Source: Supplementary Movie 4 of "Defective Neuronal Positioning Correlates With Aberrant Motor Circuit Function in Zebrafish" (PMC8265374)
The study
The authors use the zebrafish mutant off-limits (olt), which lacks working frizzled3a. In this mutant, facial branchiomotor neurons, which innervate jaw and gill muscles, were already known to stay at their birthplace in the hindbrain. They test the motor circuit by filming the jaw, scoring feeding, and examining axons, neuromuscular junctions and neuron activity.

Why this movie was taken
It is the wildtype sibling example in the jaw assay, to set beside an olt mutant of the same age. The larva, 7 days post fertilization (label "7 dpf WT"), is mounted on its side with the trunk held in agarose and the head left free. Single panel, brightfield, stereomicroscope at 90x; grey levels show tissue, with no fluorescent marker. Recorded at 18 frames per second, 600 frames; playback speeded up 1.65 times. No clock or scale bar is visible.

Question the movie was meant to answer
Does the lower jaw of a wildtype sibling move at this age and, if so, how often, how far and in what pattern over time?

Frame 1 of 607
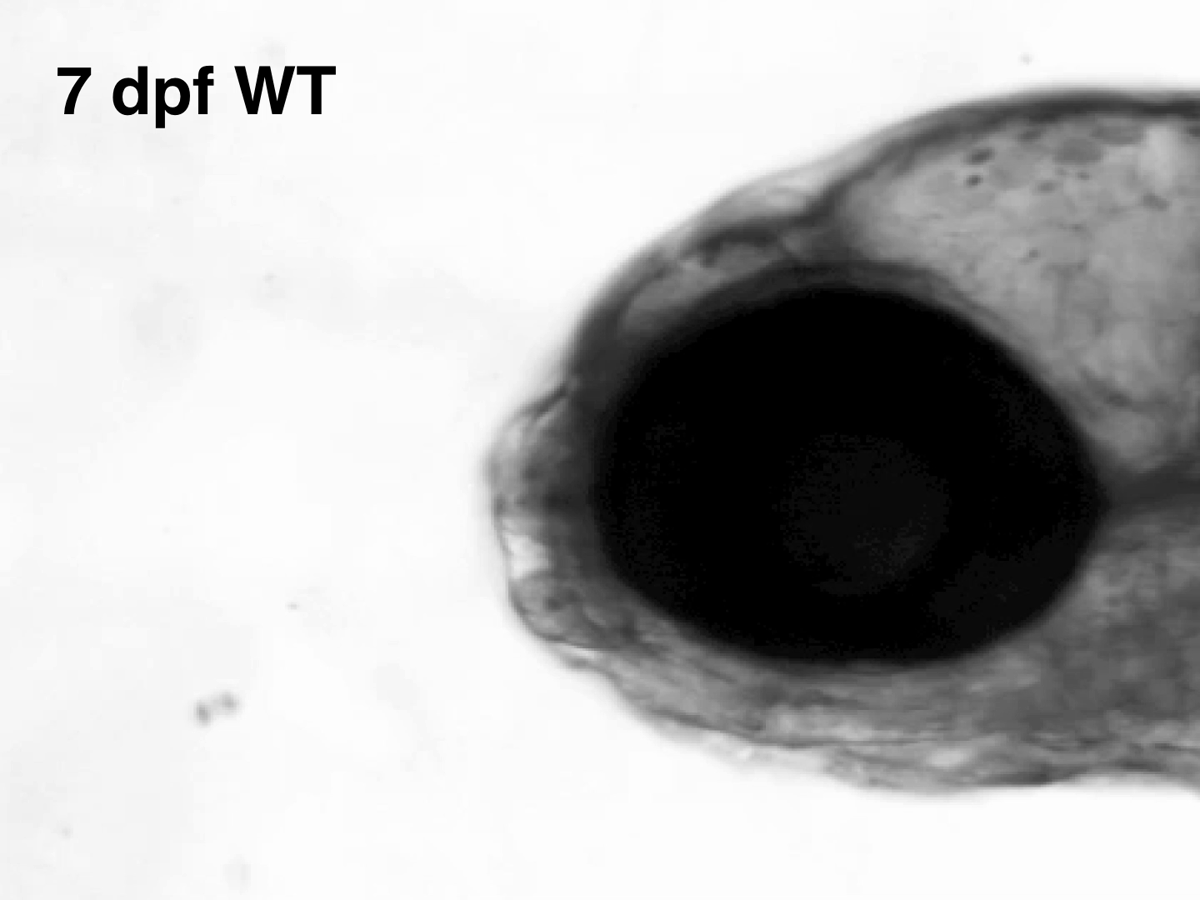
The lower jaw of this 7-day larva is a small lever system: Meckel's cartilage hinges on the palatoquadrate beneath the eye, and the ceratohyals of the hyoid arch form the mouth floor. In zebrafish, trigeminal motor neurons drive the adductor mandibulae, which closes the mouth, while facial branchiomotor neurons drive hyoid muscles such as the interhyoideus, which help open the mouth and move its floor. Alternating contractions pump water over the developing gills and also serve prey capture, which has begun by this age.

Facial motor neurons normally migrate caudally from rhombomere 4 into rhombomeres 6 and 7. This wildtype sibling should have completed that migration, though neither neurons nor individual muscles can be resolved here. Its jaw output gives the reference for asking whether olt neurons left at their birthplace still drive movement normally.

At this moment the jaw appears closed or nearly so: its tip lies against the underside of the snout with no wide gape, and the mouth floor runs as a shallow curve beneath the pigmented eye. A single frame cannot distinguish rest from one phase of a cycle. Repeated lowering of the jaw tip, with the eye and braincase still, would reveal active motor drive.

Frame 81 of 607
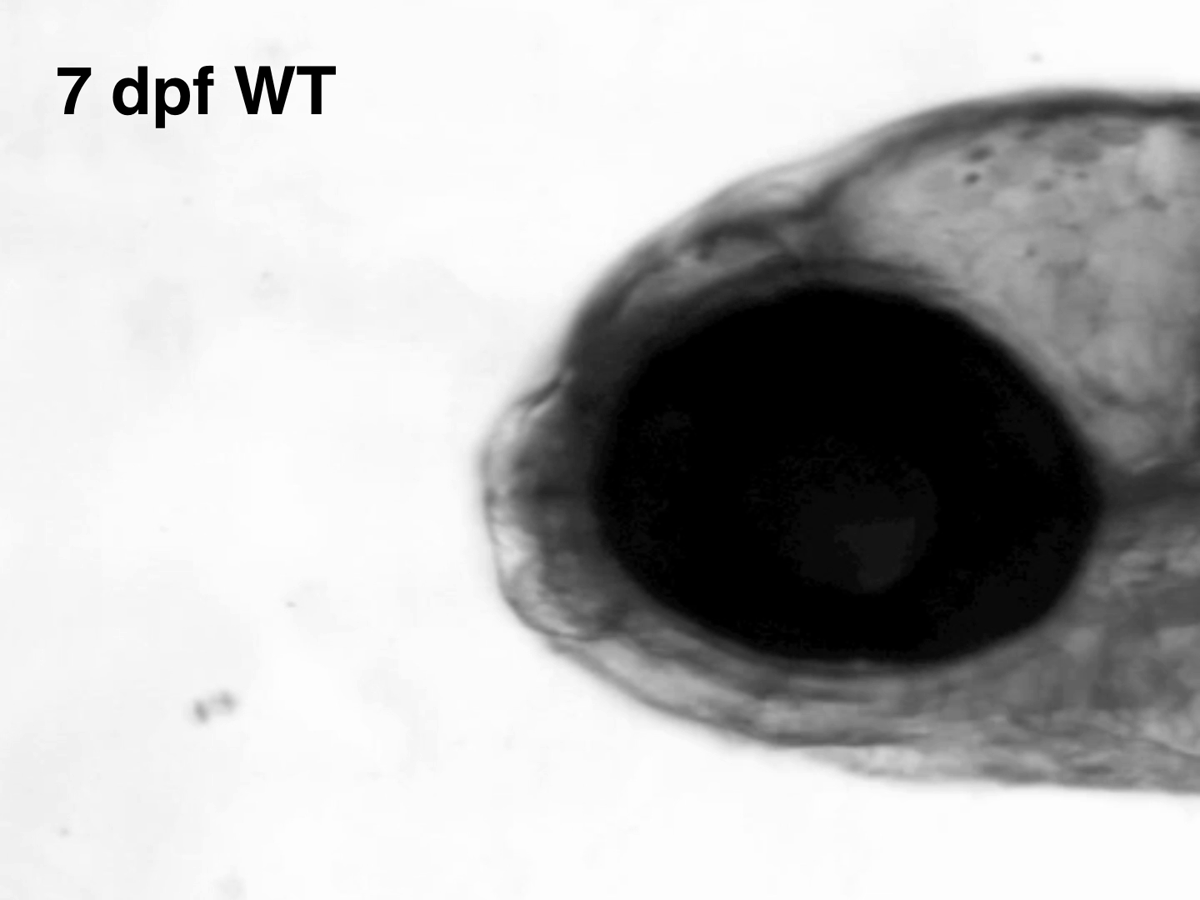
The jaw and hyoid muscles of this larva are active, opening the mouth at least three times in about 4.4 s of real time. The movie supplies a new picture only about every 0.33 s, so this is a minimum. The jaw tip drops part-way at 0.3 s over a full mouth floor, is tucked against the snout by 0.7 s, swings down to a wide gape at 1.8 s and opens clearly again at 2.8 s. Between and after these it is near closed. The braincase holds almost still, so muscle-driven movement of the jaw is likelier than drift.

Now the jaw tip is tucked while the mouth floor beneath the eye is lifted, by about 2% of the eye's length, and the wall behind the eye stays full. The raised jaw fits adductor mandibulae closing it while hyoid muscles lift the floor, probably squeezing water back toward the gills. The floor is lifted at the wide gape as well as in this tuck, so jaw and floor are probably driven in sequence rather than in strict step.

The eye also turns: its rear edge steps forward between two pictures at about 1.4 s, stays there for 1.6 s or more, and steps back. Extraocular muscles probably do this, because the front edge hardly moves.

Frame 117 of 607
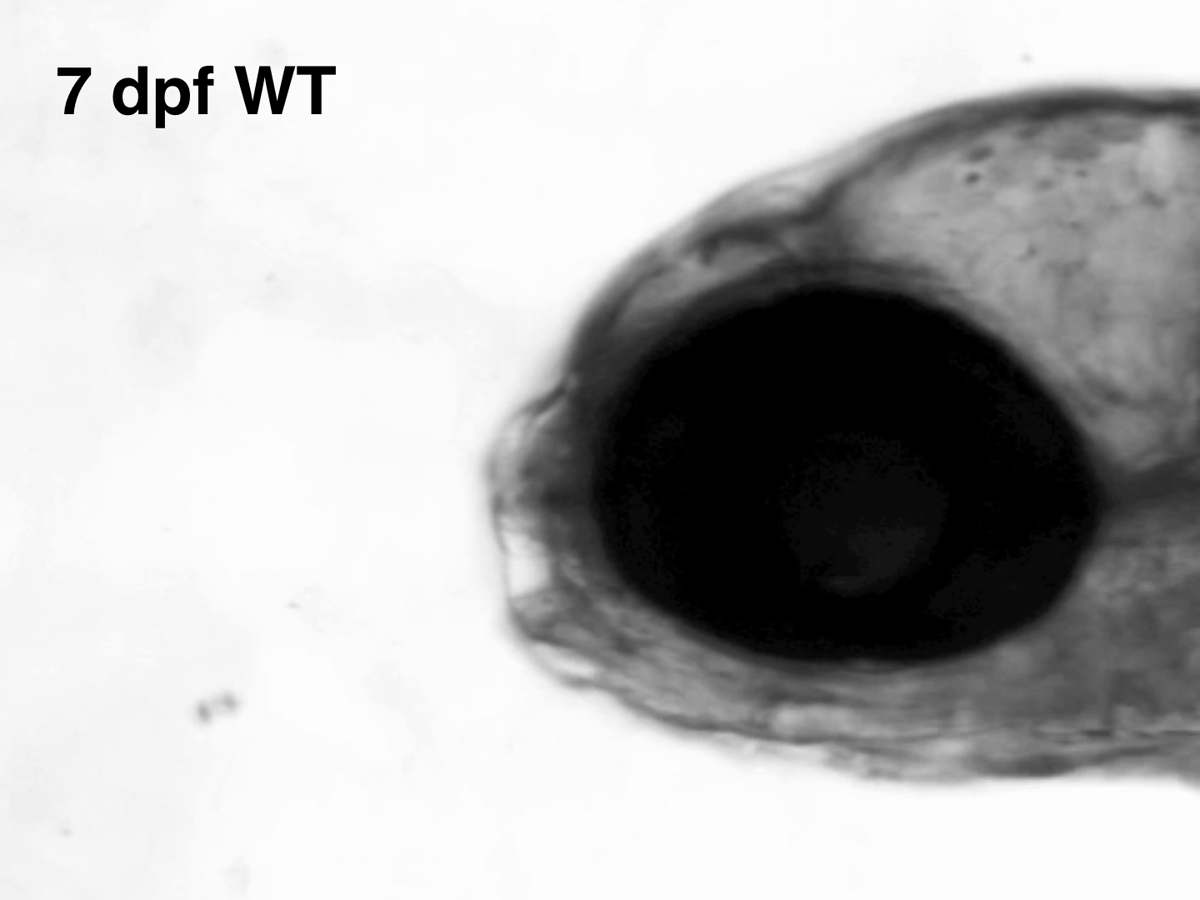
The jaw motor circuit drives at least two wide openings in about 2 s of real time. From the tucked posture, the jaw tip swings down and opens the mouth slit, narrows it through partly open postures, returns nearly closed, and then drops again to its present open position. The sampled wide openings are about 1.3 s apart, but the partly open postures between them may include the start of another stroke, so this is not yet a rate. The braincase barely moves, supporting muscle-driven jaw lowering. The snout does dip and draw back slightly with each wide gape, by 1 to 2% of the eye's length.

The hyoid region takes part. At both wide openings the ventral wall behind the eye draws upward and creases, and as the jaw closes it fills out again. The floor beneath the eye was already lifted while the jaw was tucked, so the lift probably starts before the mouth opens, and jaw and floor are phase-coupled with an offset. Facial-innervated hyoid muscles probably help open the jaw, with the trigeminal adductor closing it. Closure with rearward filling would suit a pump pushing water toward the gills, although no flow is visible.

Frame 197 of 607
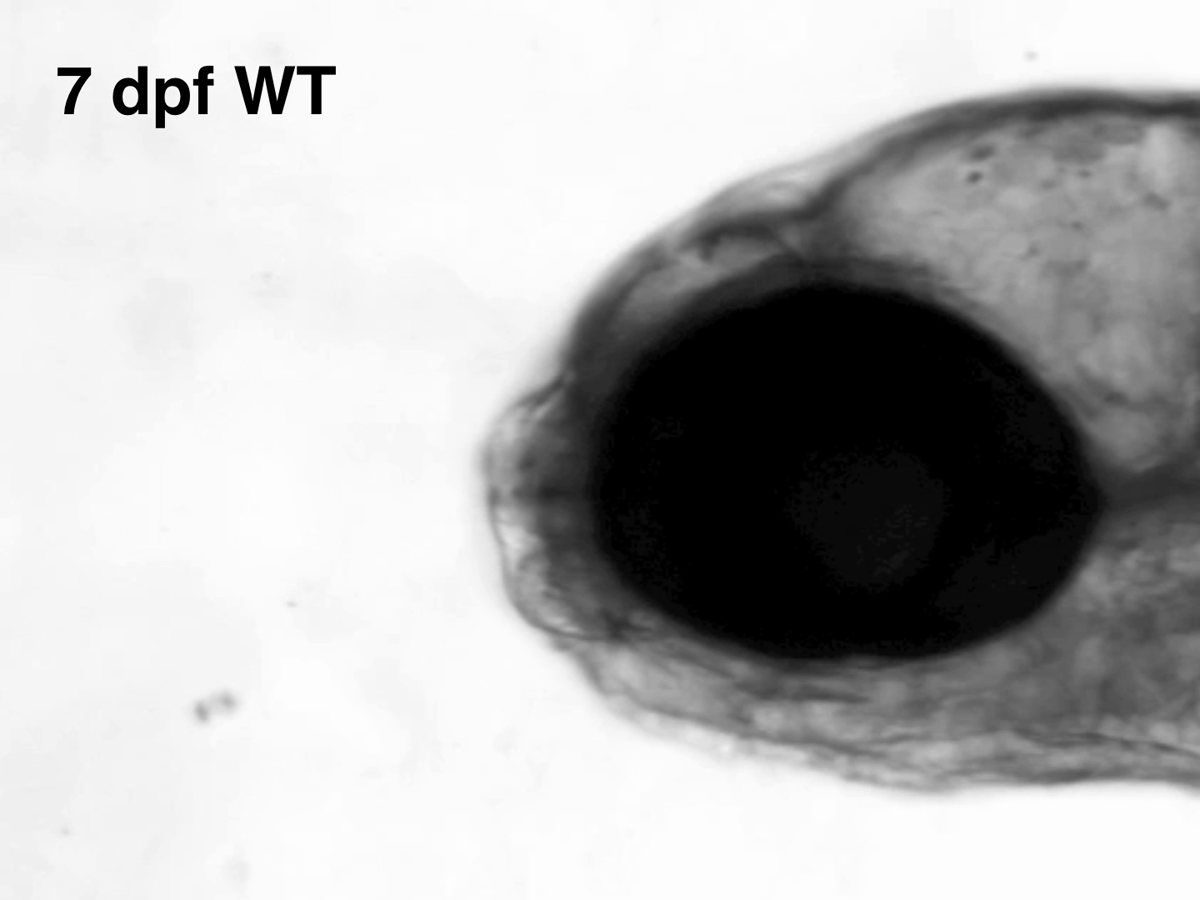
The jaw motor circuit keeps opening and closing the mouth, with at least three more openings after the one just described. The larva holds its jaw near closed for about 1 s, then tucks it at 1.3 s with the front of the mouth floor bulging below. The jaw has lowered part-way by 2.0 s, with the floor still full, and opens clearly at 3.0 s and widely at 4.1 s, with the rear wall drawn up both times. It is nearly closed again now. These openings are sampled about 1.0 to 1.1 s apart, although the first follows the previous wide gape by 2.0 s, so strokes may have been missed in that gap.

A deep tuck over a filled floor comes one picture, about 0.33 s, after two of these openings. It is therefore probably the end of a stroke, with the adductor closing the jaw as the hyoid relaxes or is depressed. The bulge could be water or soft tissue displaced by the closing jaw, or active floor lowering by another muscle.

The part-open posture over a full floor differs from the wide gapes over a lifted floor. It may be a stroke caught as it closes rather than a weaker one, so graded strength is not established.

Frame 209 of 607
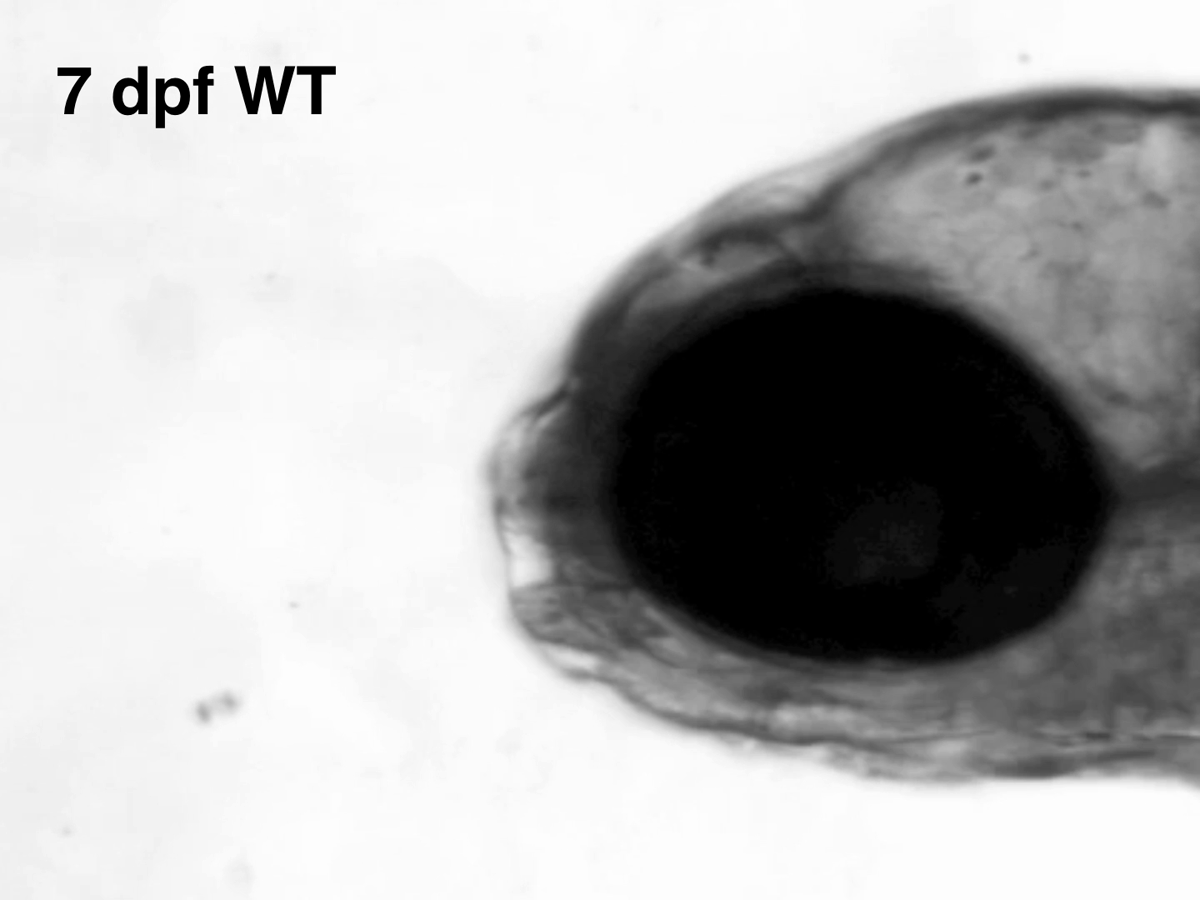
The jaw motor circuit brings the mouth from nearly closed to clearly open within one picture interval. The jaw tip and mouth floor look almost unchanged at two successive pictures 0.33 s apart; at the next, the lower jaw has swung down, exposing a clear gap beneath the snout. The stroke therefore took less than about 0.33 s, but its speed cannot be given more closely. A near-synchronous burst in the hyoid opener muscles, probably as the adductor relaxes, would explain it better than slow passive sagging.

As the jaw drops, the ventral wall behind the eye again draws up slightly and creases, so the same pairing recurs. That fits facial-innervated muscles pulling the hyoid region while the jaw lowers, although no muscle is resolved. Brief openings could easily be missed between pictures this far apart.

The eye's rear edge steps rearward by about 3% of the eye's length while its front edge stays put, and the snout dips and draws back by about half as much with the braincase nearly still. The eye has therefore probably been turned by extraocular muscles rather than shifted bodily by the jaw stroke, whereas the small snout dip probably does belong to the stroke.

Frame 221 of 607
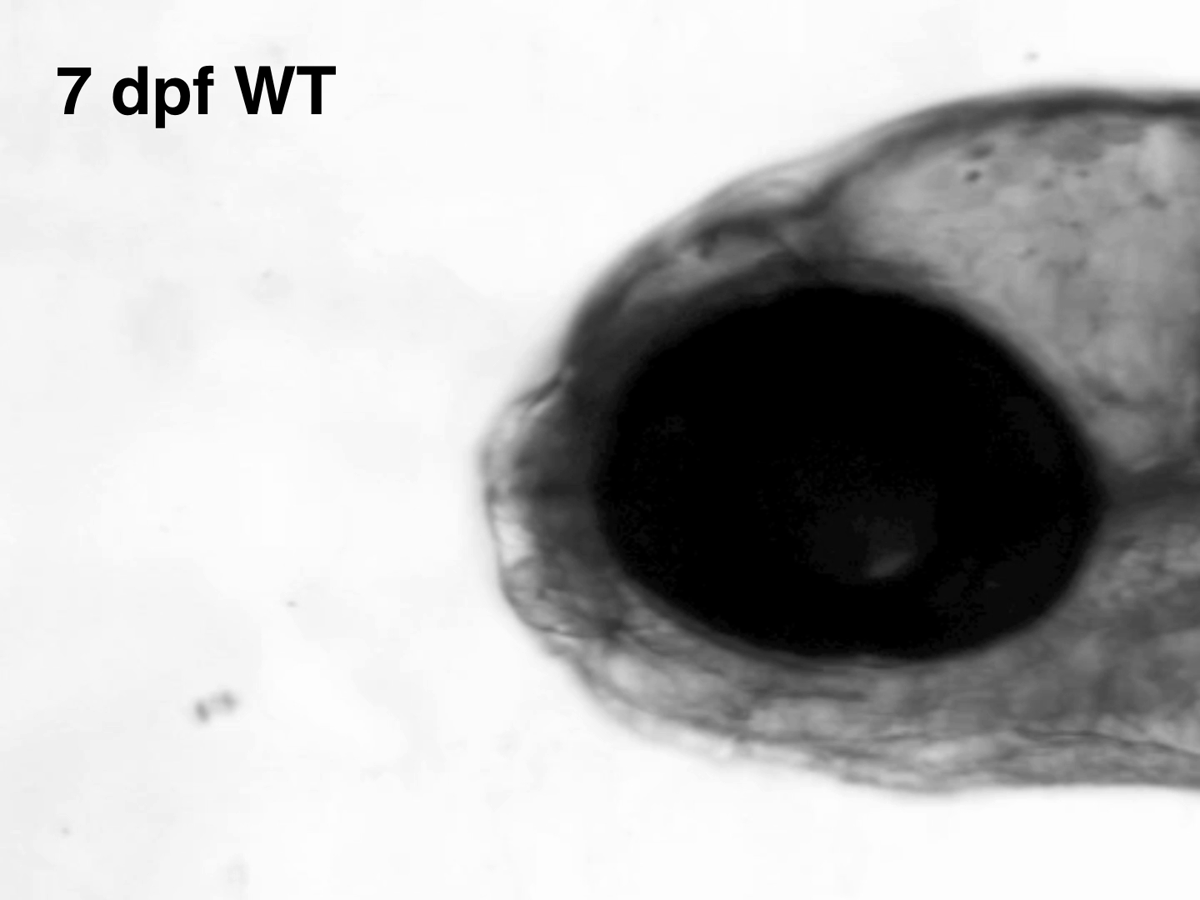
The jaw circuit closes the mouth again within one picture interval. The lower jaw is down with a clear gap at one picture, and 0.33 s later it is tucked against the snout. The mouth was closed in the pictures on either side, so this opening lasted less than about 0.67 s; whether opener drive is a twitch or sustained cannot be told. The closure probably reflects an adductor burst as the openers relax, though elastic recoil could contribute.

The creased ventral wall behind the eye drops and smooths as the jaw rises, and the floor beneath the eye fills out further in the following picture. The hyoid region is therefore released during and just after closure, from the rear first. That would suit water being moved back toward the gills, though no flow is visible.

The eye's rear edge comes part of the way forward and its front edge hardly moves. The eye thus keeps part of its new angle after the mouth has shut, which supports an extraocular turn followed by a drift toward the centre. Spontaneous saccades followed by such drifts are known in zebrafish larvae (PMC5050213).

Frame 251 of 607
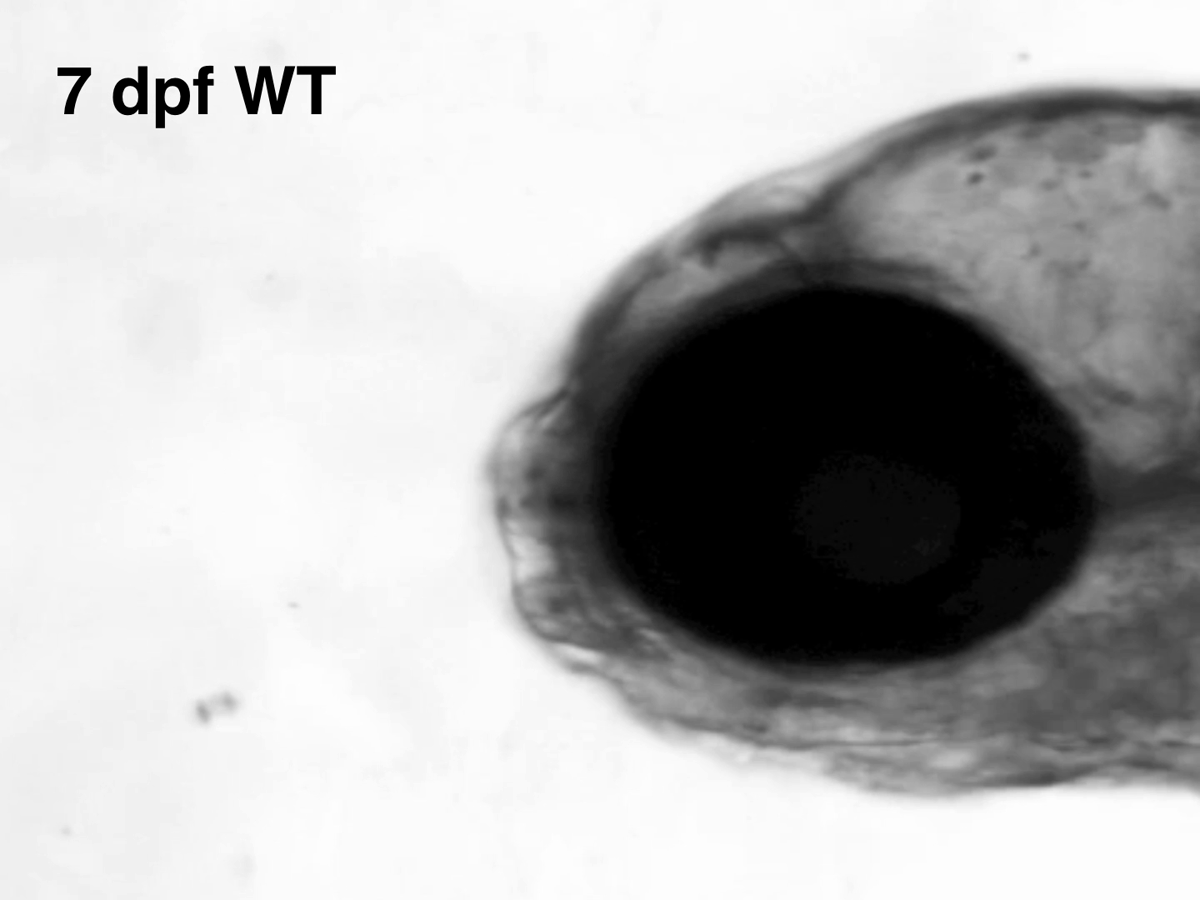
The jaw circuit holds the mouth closed at four pictures spanning about 1 s and then lowers the jaw part-way at the last two. The larva keeps its jaw tucked over a full mouth floor until about 1.0 s. By 1.3 s the jaw tip is slightly lowered while the floor beneath the eye is lifted and smooth and the wall behind the eye bulges. By 1.7 s a small gap is open and the floor has filled out again.

The floor therefore lifts before or early in the opening, and its fall comes while the mouth is still slightly open. The interhyoideus and its partners probably contract first, raising the hyoid and pushing water rearward, and relax as the jaw comes up. The small gap may be the tail of a stroke whose peak fell between the two pictures, so it is not good evidence for a weakly driven opening.

The eye now supplies a test of coupling. Its rear edge steps forward and the lens glint disappears while the jaw is still closed, and the new angle persists as the jaw lowers. Extraocular muscles therefore probably turned the eye, so a jaw stroke cannot be the only cause of its movements.

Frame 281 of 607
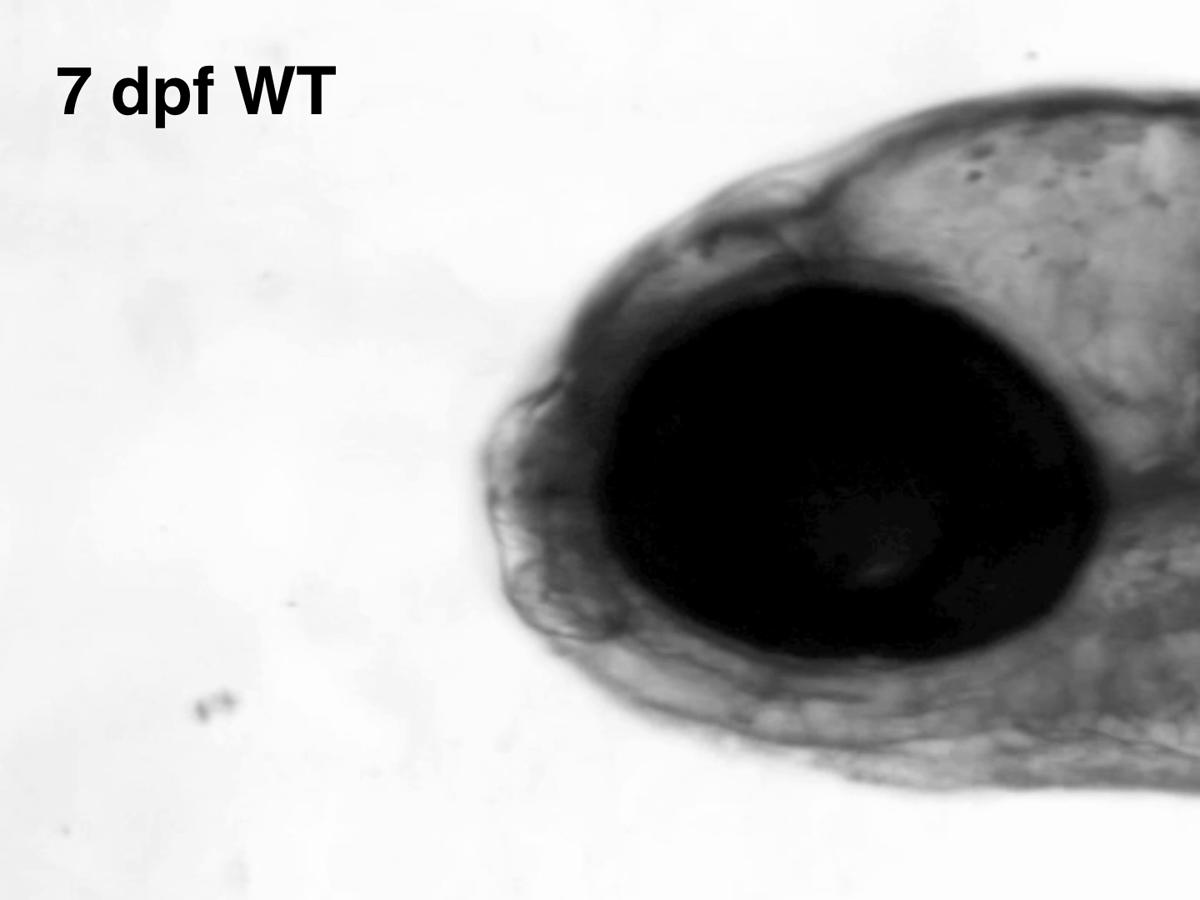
The jaw circuit closes the mouth and then works within the closed range, with no open gape at any of the five pictures over about 1.7 s. The larva raises its jaw within the first 0.3 s over a full floor, tucks it more tightly at about 1.0 s, eases off by 1.3 s and has tucked again now. The two tucks are about 0.67 s apart, though an opening could fall between pictures. At both tucks the floor beneath the eye is smooth and slightly lifted while the wall behind the eye is fuller; in the other closed postures it is lumpier and hangs lower. Hyoid shape therefore changes even while the mouth is shut. Adductor drive with some hyoid contraction would probably explain it, shifting water from the mouth toward the gills, though no flow is visible.

The eye's rear edge steps rearward by almost 4% of the eye's length and its lens glint returns within the last 0.3 s, while its front edge stays put. The earlier tuck brought neither change, so the same jaw posture occurs with different eye positions. This strengthens the case for extraocular muscles turning the eye independently of the jaw.

